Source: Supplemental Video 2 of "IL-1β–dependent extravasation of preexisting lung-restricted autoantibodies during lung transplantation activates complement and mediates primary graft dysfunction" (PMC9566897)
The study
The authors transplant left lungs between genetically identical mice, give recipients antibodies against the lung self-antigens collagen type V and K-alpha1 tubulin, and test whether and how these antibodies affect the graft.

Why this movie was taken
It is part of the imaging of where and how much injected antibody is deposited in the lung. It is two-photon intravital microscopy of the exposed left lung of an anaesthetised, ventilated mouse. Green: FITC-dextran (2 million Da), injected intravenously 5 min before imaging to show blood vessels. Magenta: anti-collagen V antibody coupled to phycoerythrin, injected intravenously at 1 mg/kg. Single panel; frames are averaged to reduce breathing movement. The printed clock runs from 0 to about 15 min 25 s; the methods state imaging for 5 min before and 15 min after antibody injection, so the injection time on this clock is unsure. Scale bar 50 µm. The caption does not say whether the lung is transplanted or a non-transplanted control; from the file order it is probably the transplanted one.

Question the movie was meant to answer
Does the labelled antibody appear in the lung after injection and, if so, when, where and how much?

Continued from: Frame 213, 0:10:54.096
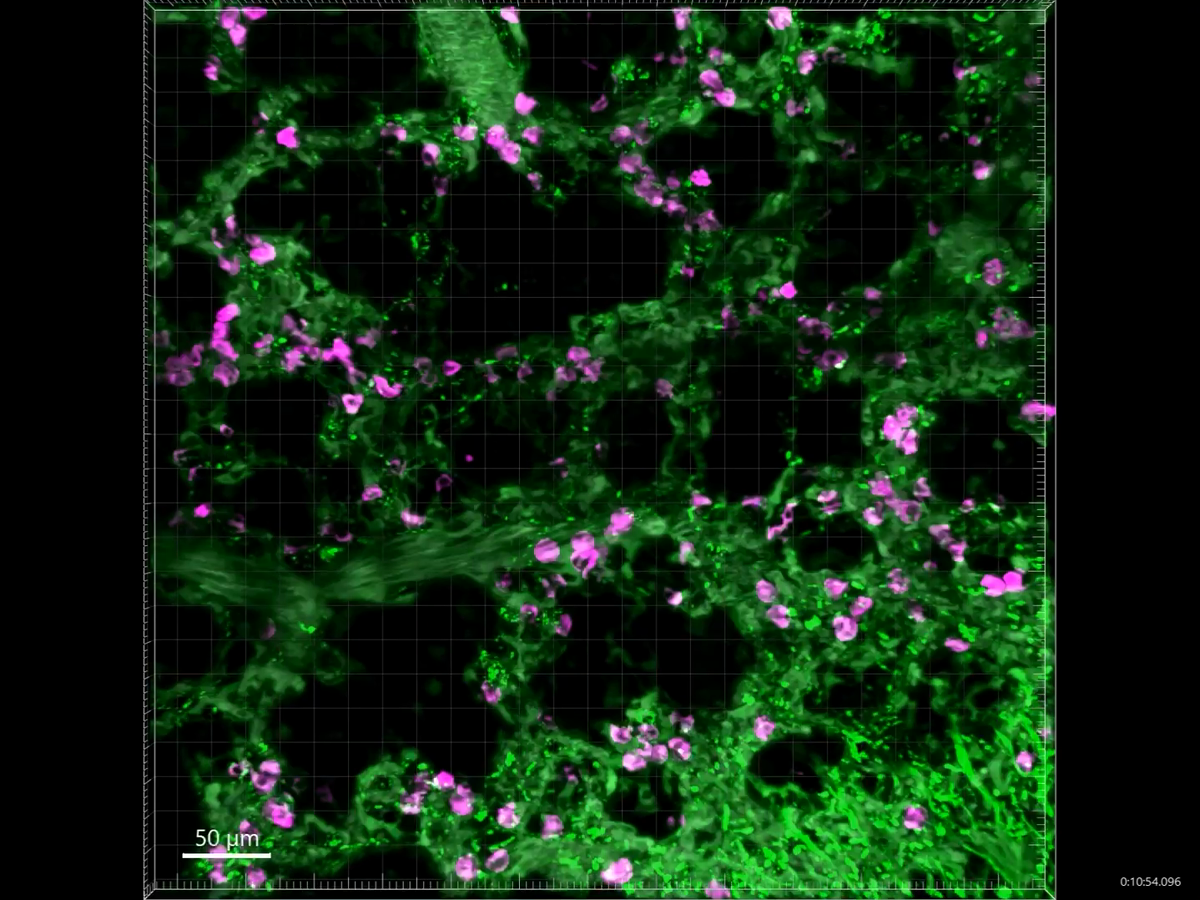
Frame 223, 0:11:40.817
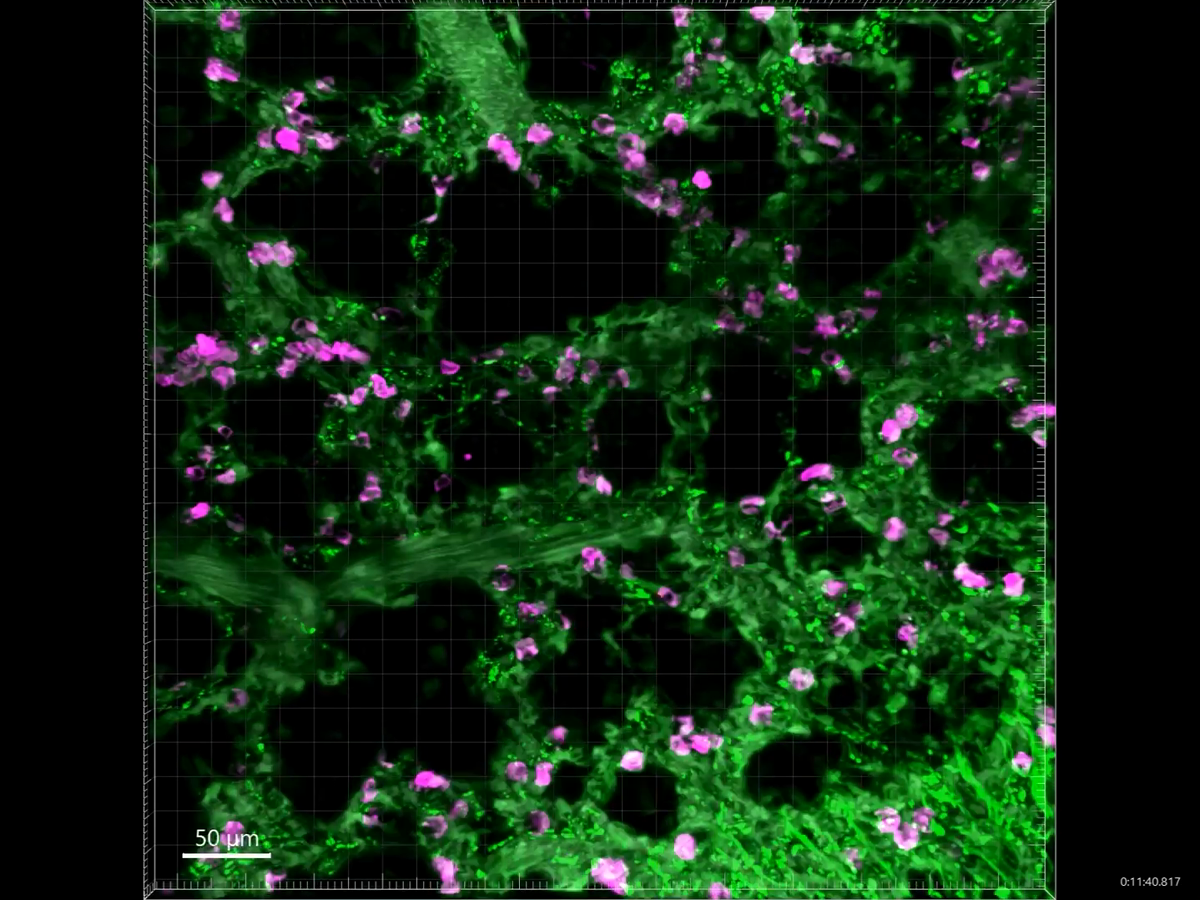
Antibody-labelled cells keep shifting between jams, with retained cells acting as apparent gathering points. One bright cell at a septal junction near the upper large vessel keeps its place in all three distinct images (10:54, 11:22 and 11:40), and by 11:40 several others crowd against it. This suggests a stationary leukocyte narrows the path for the next, though adhesion between cells is also possible.

Elsewhere crowding eases. The small vessel's rosette falls to a pair, and the group at the end of the lower large vessel shrinks to one main cell by 11:22, which remains near there at 11:40. Another septum gains a dense clump by 11:40, so cells are being redistributed rather than simply clearing.

Curved, stretched cells reappear along the small alveolus at 11:22, then become fewer. Depth shifts there, and near the fibrous region where a small group gathers, make those changes uncertain. No antibody-coated strands or alveolar flooding are evident.

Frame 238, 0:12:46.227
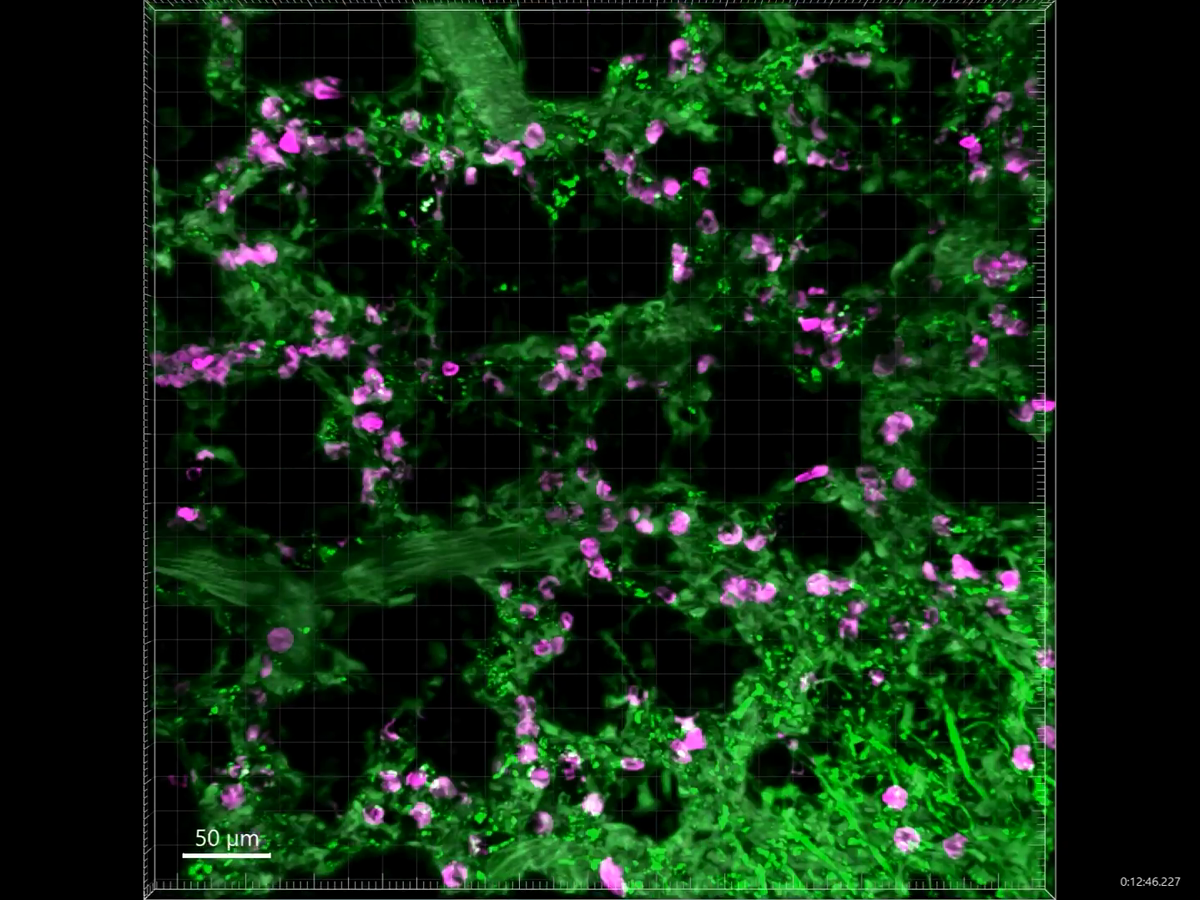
A wave of antibody-labelled cells has gathered in the capillary mesh beyond the end of the lower large vessel. Only scattered cells lay there at 11:40, but eight or more round ones crowd it by 12:18. The nearby vessel and alveolar outlines match between those images, so this is probably arrival rather than a depth shift. By 12:36 the group has become smaller clumps and spaced cells, as if leukocytes were spreading into separate capillary segments.

A round cell reaches the branch of that vessel by 12:18 and holds through the next refresh. The small vessel's pair grows into a curved clump, then compacts. Nearby, a bright cell narrows into a rod about 20 µm long, consistent with capillary squeezing. The bright septal-junction cell still holds its place, with neighbours thinning and then crowding again.

A new septal chain about 60 µm long at 12:36 is less certain, because depth has changed by then. More strands are exposed, still without visible antibody coating, and the alveoli remain largely dextran-free.

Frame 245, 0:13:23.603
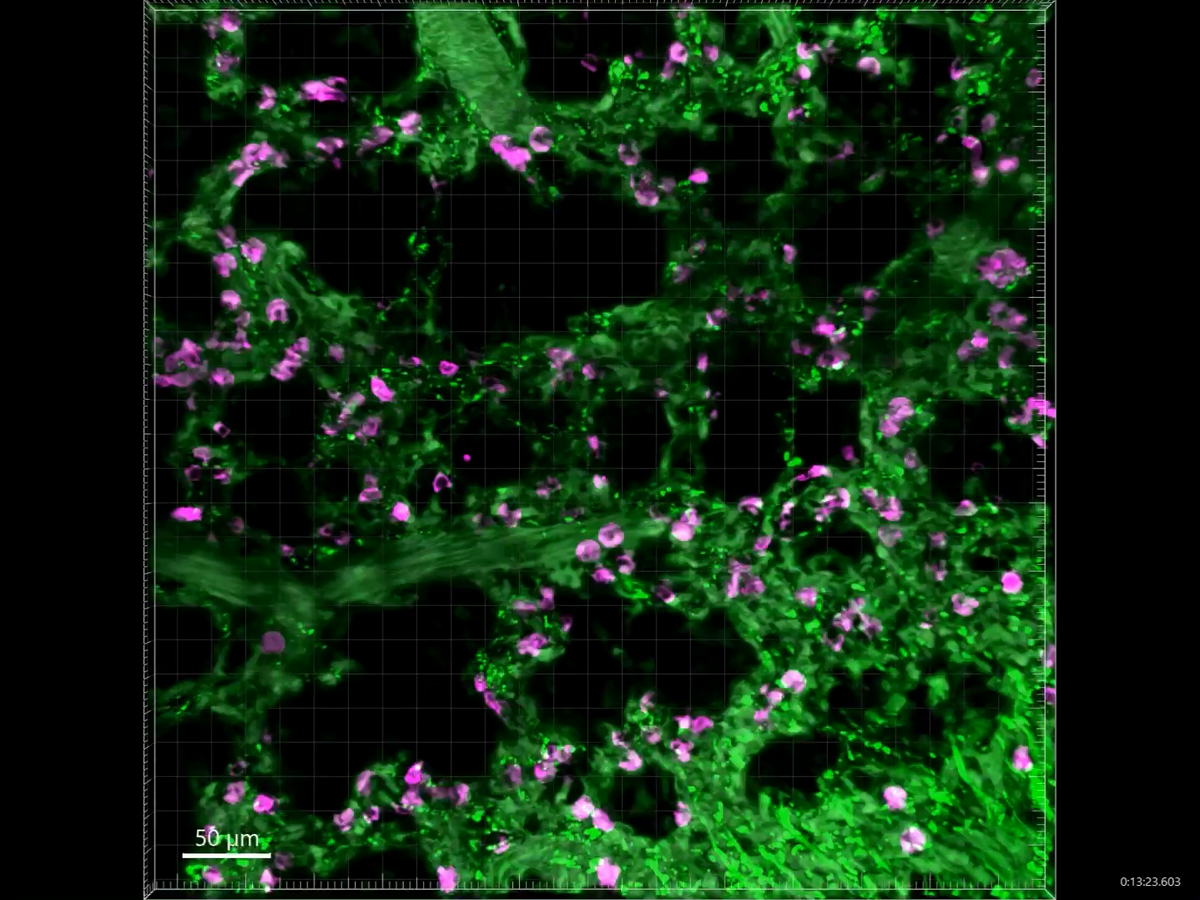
Antibody-labelled cells continue to form and clear short trains, while some remain lodged. By 12:55 a clump below the lower large alveolus gives way to a packed row along its wall. By 13:23 that row has opened into a small group and three spaced cells farther along the wall, as if leukocytes were dispersing through neighbouring capillary segments. The 60 µm septal chain also shrinks to a clump and then loosens, so it was not a lasting deposit.

Even a well-held cell can go: the bright septal-junction cell, in place since about 8:52, is no longer there by 12:55, and a train of cells lies along that septum instead. The rod-shaped cell stays elongated in nearly the same place through both refreshes, suggesting a leukocyte wedged in a capillary rather than one passing quickly. Two small bright septal cells and the round branch cell also hold, the latter for about a minute. More round cells sit at the end of the lower large vessel by 13:23.

Dextran outlines, alveolar shapes and fibrous strands differ at 13:23, so depth could explain some local gains and losses. No antibody-coated strands or alveolar flooding are evident.

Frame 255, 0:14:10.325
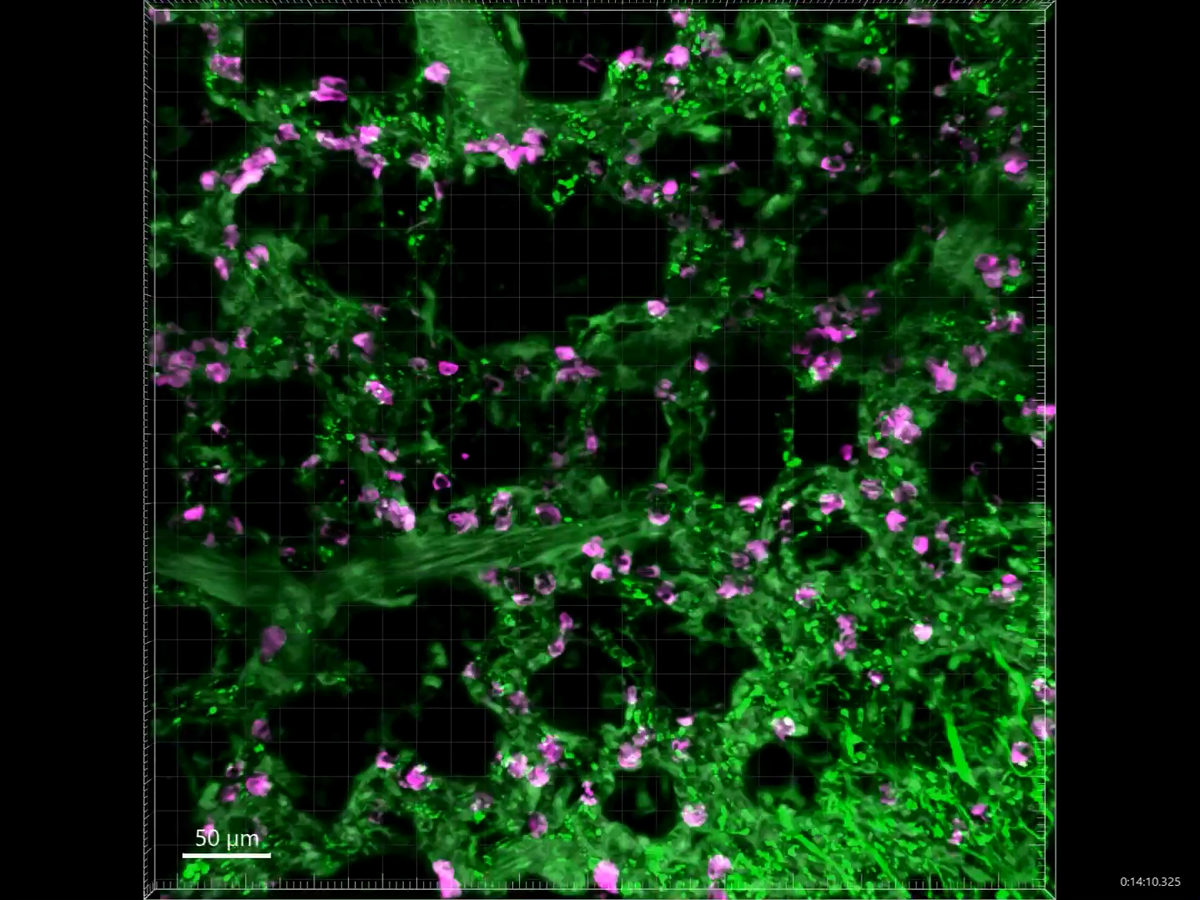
Antibody-labelled cells are queuing again where the upper large vessel narrows. A clump and a neighbouring round cell there become a crowded train about 40 µm long by 14:10. The vessel outline closely resembles that at 13:23, which favours real arrival, and repeated jams at this entrance suggest a persistent bottleneck, perhaps geometric, adhesive or both.

At the end of the lower large vessel, round cells form a short column by 13:51, then become spaced by 14:10. Elsewhere a rosette about 25 µm across loosens to a few cells, while another small group tightens. The 13:51 image is at another depth, so the exact sequence is uncertain.

The round branch cell has now remained for about two minutes, and a small bright septal cell also holds. The rod-shaped cell is no longer evident as a rod; a rounder cell at its site may be the same one or a replacement.

The thicker strands are back in focus, again without visible antibody coating, while nearby cell losses could be optical. The alveoli remain largely dextran-free.

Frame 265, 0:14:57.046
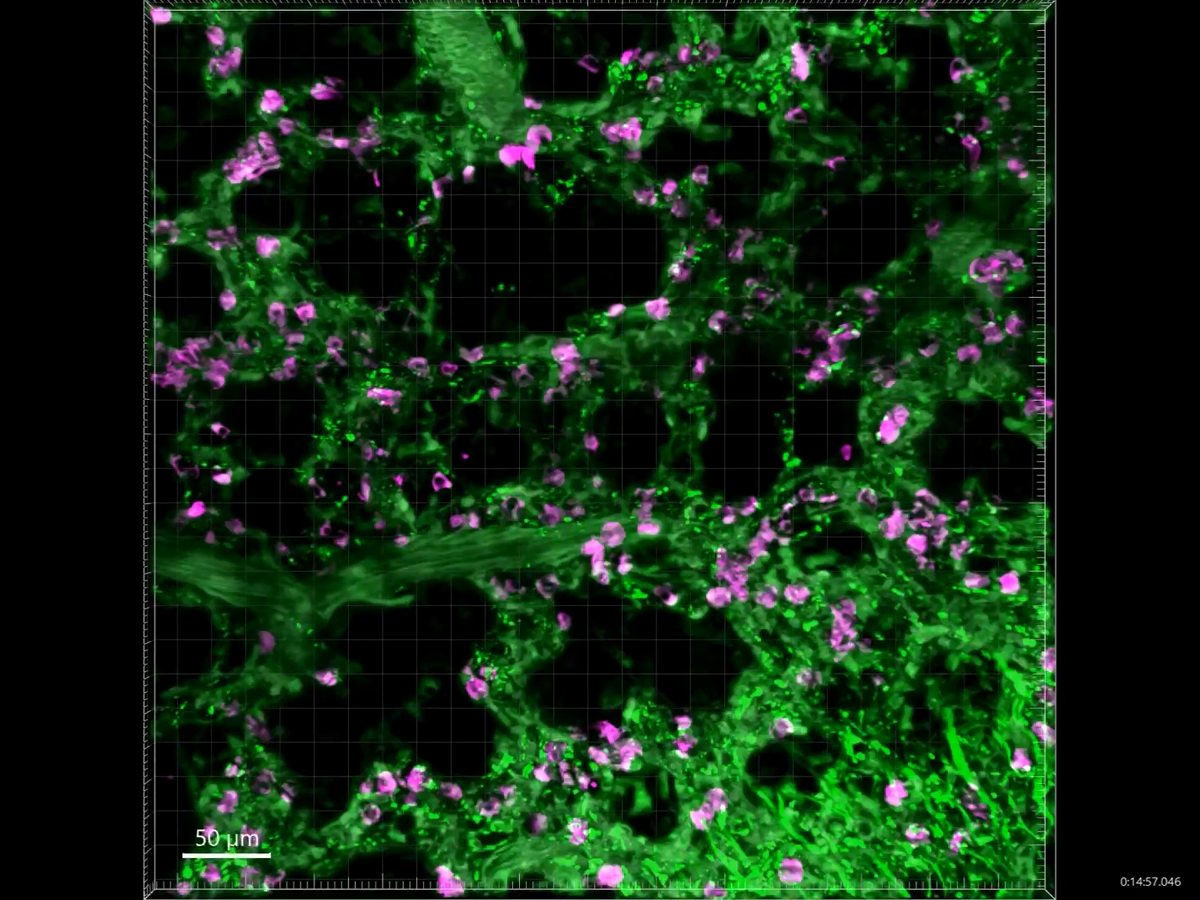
Antibody-labelled cells are again moving on from one bottleneck while crowding elsewhere. Where the upper large vessel narrows, the 40 µm train is reduced to a compact, bright pair by 14:38. The vessel outline is almost unchanged, so most of that queue probably cleared.

Around and beyond the end of the lower large vessel, round cells gather and a branching chain about 60 µm long appears, as if leukocytes were filling connected capillary segments. Depth has changed nearby: a septum has vanished from the alveolus below, so part of this gain may be optical. A septal clump beside a small alveolus broadens into a striped, lacy group, perhaps cells deformed in the mesh or moving during acquisition.

The branch cell keeps roughly its place, now for over two minutes, though it looks dimmer. A bright septal cell and a ring-shaped one also stay, so retention and traffic still coexist. No antibody-coated strands are evident, and the alveoli remain largely dextran-free. All this appears in one refresh, so speeds remain unknown.

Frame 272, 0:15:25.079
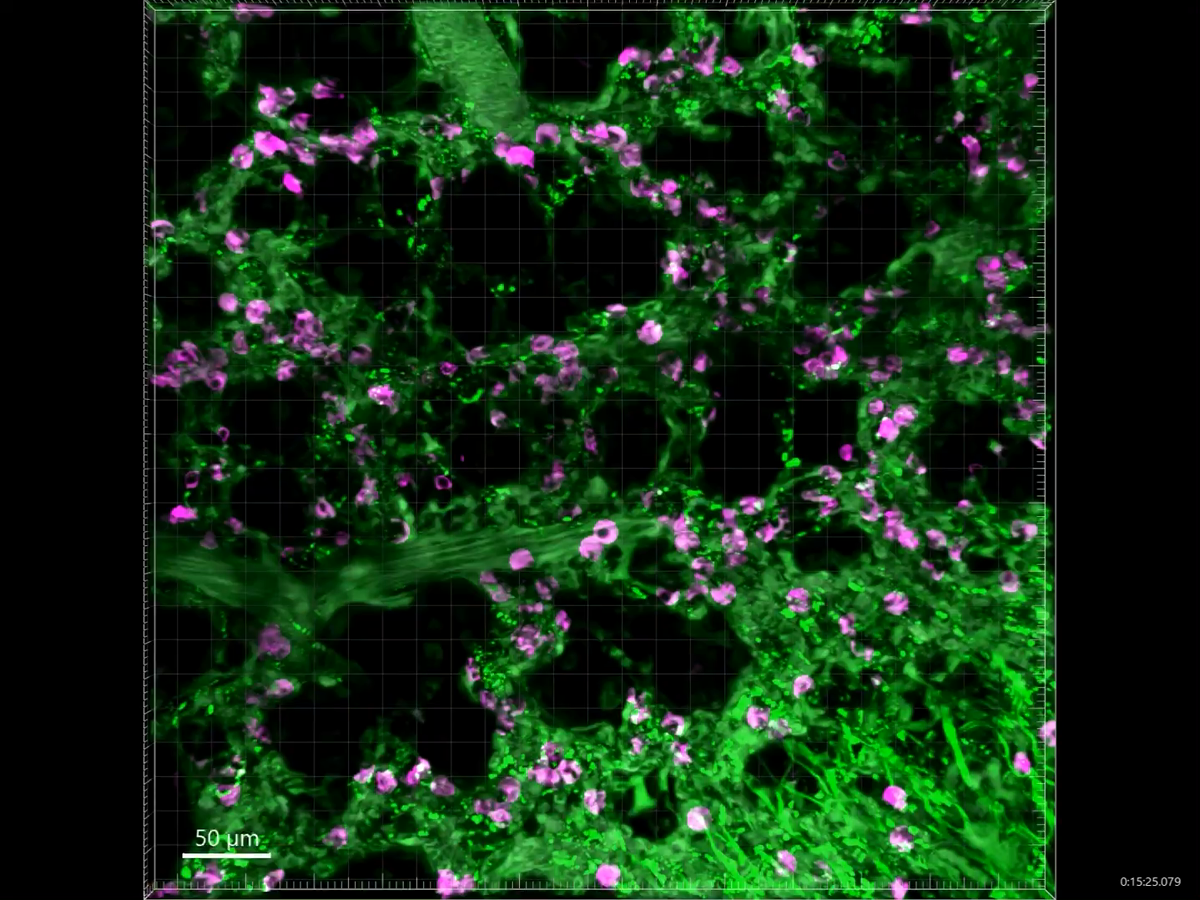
Antibody-labelled cells are still jamming and clearing as the clip ends, and there are now more of them in view: bright labelled spots are about half again as many as at 2:10 (roughly 184 against 119). Beyond the end of the lower large vessel, the 60 µm branching chain breaks into clumps by 15:06 and mostly separate round cells by 15:25, so it was a transient crowd. At that vessel's end a ring-shaped cell now abuts another, with a third farther along, while cells below the alveolus gather into a rosette. At the upper large vessel's end, one bright cell remains with neighbours spaced along the adjoining wall. Some depth shift contributes to these changes.

A small bright septal cell keeps its place, now for about ten minutes, and labelled material remains at the branch, though its larger, dimmer outline at 15:06 makes one held cell uncertain.

Over 15 minutes, then, visible antibody is mainly cell-associated, probably on leukocytes, without clear fibrils or alveolar flooding by dextran. Fainter matrix binding could be missed, and without a control antibody this movie cannot separate collagen V recognition from Fc-receptor or phycoerythrin uptake.

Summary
Blood leaves the lung's larger vessels through a fine capillary mesh in the alveolar walls, where leukocytes must deform to pass: mouse lung capillaries are under 5 µm wide, and most lung neutrophils there pass slowly (PMC12126238). The opening title identifies this lung as transplanted. For the 5 min before injection, dextran filled these vessels and no antibody signal was visible. After the clock restarted, anti-collagen V appeared as a vascular haze and, much more strongly, on or in cells about 10-15 µm across, at full brightness from the first measurable post-injection image. These were probably leukocytes. They formed files and clumps, then dispersed, as in the small vessel's columns (2:57, 7:37) and rosettes (9:11, 10:54). The narrowing end of the upper large vessel repeatedly jammed (9:11-10:07, 14:10) and cleared. About half of the labelled spots are found again within 5 µm in the next image, against 8% by chance, so holding and travel coexist. Some stops lasted a minute or two; a septal-junction cell held from 8:52 to 12:36, a small bright septal cell from 5:27 to the end, and another site stayed labelled from 2:10 to 14:38. Bright labelled spots rose from about 119 at 2:10 to 184 at 15:25, mostly after 12 min, although depth drift also exposed more tissue. No gross dextran leak into alveoli was evident. Images refresh only every 19-28 s, so speeds cannot be measured.

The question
Partly answered. Antibody does appear: it is absent through the 5:00 baseline and already at its plateau when the post-injection clip begins, once the blending of the clips is allowed for. The rise itself was not recorded, so the delay after injection is unknown. The antibody lies mainly on or in cells in septal capillaries and some larger vessels (2:57, 7:09, 11:40, 15:25), with no clear fibrillar or sheet-like deposits, even on exposed strands that were already visible before injection. In the same authors' control-lung movie, the same antibody also labels similar cells, and a similar share of them stay put, so cell labelling is not unique to the graft. The displayed amount differs: labelled area grows from 4.1 to 6.5% of the field here but falls from 2.7 to 1.8% in the control. One animal each, and possibly different display settings, make that difference suggestive only. Weak matrix binding could be missed, and neither movie has a control antibody, so collagen V-specific deposition is not shown.

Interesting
1. Mobile, leukocyte-like cells carry most visible antibody in both graft and control lung. They may bind it through Fc receptors, which non-classical monocytes carry in every Fcγ class (PMC11235341), take up phycoerythrin, or carry collagen V themselves. I am fairly confident of mobile cells, but not of identity or mechanism. Test with Ly6G and monocyte markers, phycoerythrin-isotype antibody, Fc-receptor blockade and labelled Fab fragments.

2. Certain vessel entrances jam repeatedly, and held cells seem to gather others. This could reflect narrow geometry, adhesion or cell clumping. Recurrence is well supported; the cause is open. Since the control shows at least as much holding, it need not come from transplantation. Test with faster imaging of the same sites, flow tracers and integrin blockade, using a leukocyte label present before injection.

3. In the graft, labelled cells increase while the haze in the upper large vessel falls by about a third relative to dextran (0.48 at 2:38 to 0.32 at 15:25). In the control, the displayed label declines while its dextran signal rises. Labelled cells may be accumulating in the graft as antibody leaves the blood. I have modest confidence, given depth drift and uncertain display scaling. Test with fixed-depth volumes, raw intensities and timed blood measurements of antibody, compared with isotype control and more non-transplanted lungs.

